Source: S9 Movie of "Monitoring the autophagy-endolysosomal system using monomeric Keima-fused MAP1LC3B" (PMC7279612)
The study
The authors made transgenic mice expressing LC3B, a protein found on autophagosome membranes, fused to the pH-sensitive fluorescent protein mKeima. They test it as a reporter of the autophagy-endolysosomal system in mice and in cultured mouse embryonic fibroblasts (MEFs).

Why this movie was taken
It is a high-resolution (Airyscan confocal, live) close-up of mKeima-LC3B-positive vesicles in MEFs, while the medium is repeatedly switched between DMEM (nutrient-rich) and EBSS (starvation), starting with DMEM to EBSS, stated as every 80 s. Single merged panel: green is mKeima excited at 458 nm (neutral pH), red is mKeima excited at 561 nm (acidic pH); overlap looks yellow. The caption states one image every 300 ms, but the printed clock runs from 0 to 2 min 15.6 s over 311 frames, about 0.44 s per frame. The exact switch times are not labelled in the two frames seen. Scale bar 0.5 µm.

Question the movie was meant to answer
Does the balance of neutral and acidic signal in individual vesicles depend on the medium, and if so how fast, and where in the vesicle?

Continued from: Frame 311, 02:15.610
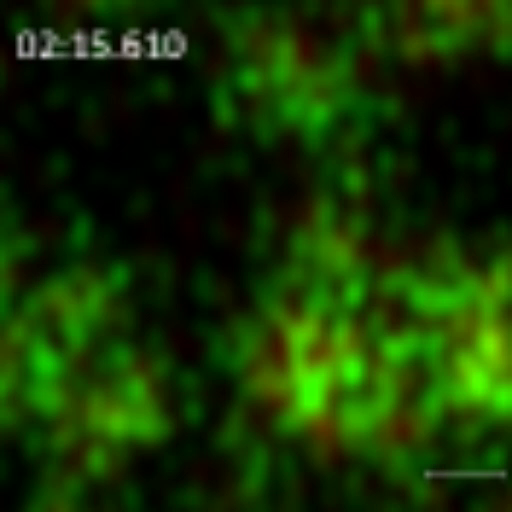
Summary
LC3B marks autophagosome membranes, and mKeima reports the pH around it. LC3B trapped inside meets acid once the compartment fuses with endosomes or lysosomes and V-ATPase pumps protons in, while LC3B in the cytosol stays neutral.

Vesicles began mixed in DMEM, with a neutral-to-acidic signal ratio near 1.1. They turned acid-rich together at 26–27 s (ratio about 0.6), relaxed slightly to about 0.75 after 52 s and became more acid-rich again after a disturbance at 105 s. Within about one second at 115–116 s they switched to neutral-leaning, with a ratio above 2 that lasted to the end (135.6 s). In both steps the two signals moved in opposite directions, which defocus cannot explain. The changes are too fast for new autophagosomes.

Meanwhile, vesicles touched, parted and travelled on diverging paths at about 0.2–0.4 µm/s, probably on microtubules, apart from a few jumps of the whole group. Fusion was never demonstrated. Vesicles kept entering and leaving focus, so few could be followed throughout.

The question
The balance of the two signals very probably depends on the medium. The switches are unmarked, but the timing fits. The first 16.6 s belong to the paper's DMEM-only recording, which stays balanced for two minutes. The group is disturbed near 17 and 105 s, and the pH signals step about 10 s after each, near 27 and 115 s. The gap of about 88 s is close to the stated 80 s. The paper's whole-cell recording shows the same order: acid after EBSS, neutral after DMEM. Exchanging DMEM for DMEM, or EBSS for EBSS, does not reproduce it. EBSS therefore brings the acid-rich state and DMEM reverses it. Each step takes about one to two seconds.

Where within a vesicle remains unanswered. Acidic centres with neutral surroundings (12.8, 96.2, 131.2 s) were fleeting. The two excitations are taken at different moments: when the group moved, at 16.6 and 25.8 s, their images were displaced by about a quarter of a micrometre, enough to create false acid edges.

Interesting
1. The change may not be confined to vesicles. Weak signal between them shifts too, and in the whole-cell recording nuclei, which contain no lysosomes, shift in the same direction. Cytosolic pH may therefore change, though out-of-focus light could contribute. Known nutrient control looks too slow: in MEFs, mTORC1 inhibition lowered lysosomal pH only from 4.7 to 4.5 over an hour, and amino-acid starvation reached the same level [PMC9385660]. In HEK293 cells, bicarbonate buffer instead of Hepes lowered cytosolic but not lysosomal pH [PMC10068769]. Confidence is moderate for a shift beyond vesicles, low for its cause. Test unfused cytosolic mKeima, and pH- and bicarbonate-matched media with and without amino acids.

2. DMEM did not just restore the start; cells ended more neutral than they began, here and in the whole-cell recording. This could be rebound after an acid load, or a fall in acidic signal from bleaching. Vesicles also differ: at 122.0 s one body carries strong signal of both kinds. Confidence is high for the overshoot in signal ratio, low for its cause. Block proton exporters, add bafilomycin A1, and calibrate mKeima with nigericin in pH-clamped buffers.

3. Two vesicles repeatedly met and parted (0–15 s) without visible fusion. This could be reversible tethering, or brief exchange below detection. Confidence is moderate for contact, low for exchange. Use fast volumetric imaging with simultaneous excitation and a luminal dye-transfer assay, then deplete HOPS tethers or syntaxin 17.

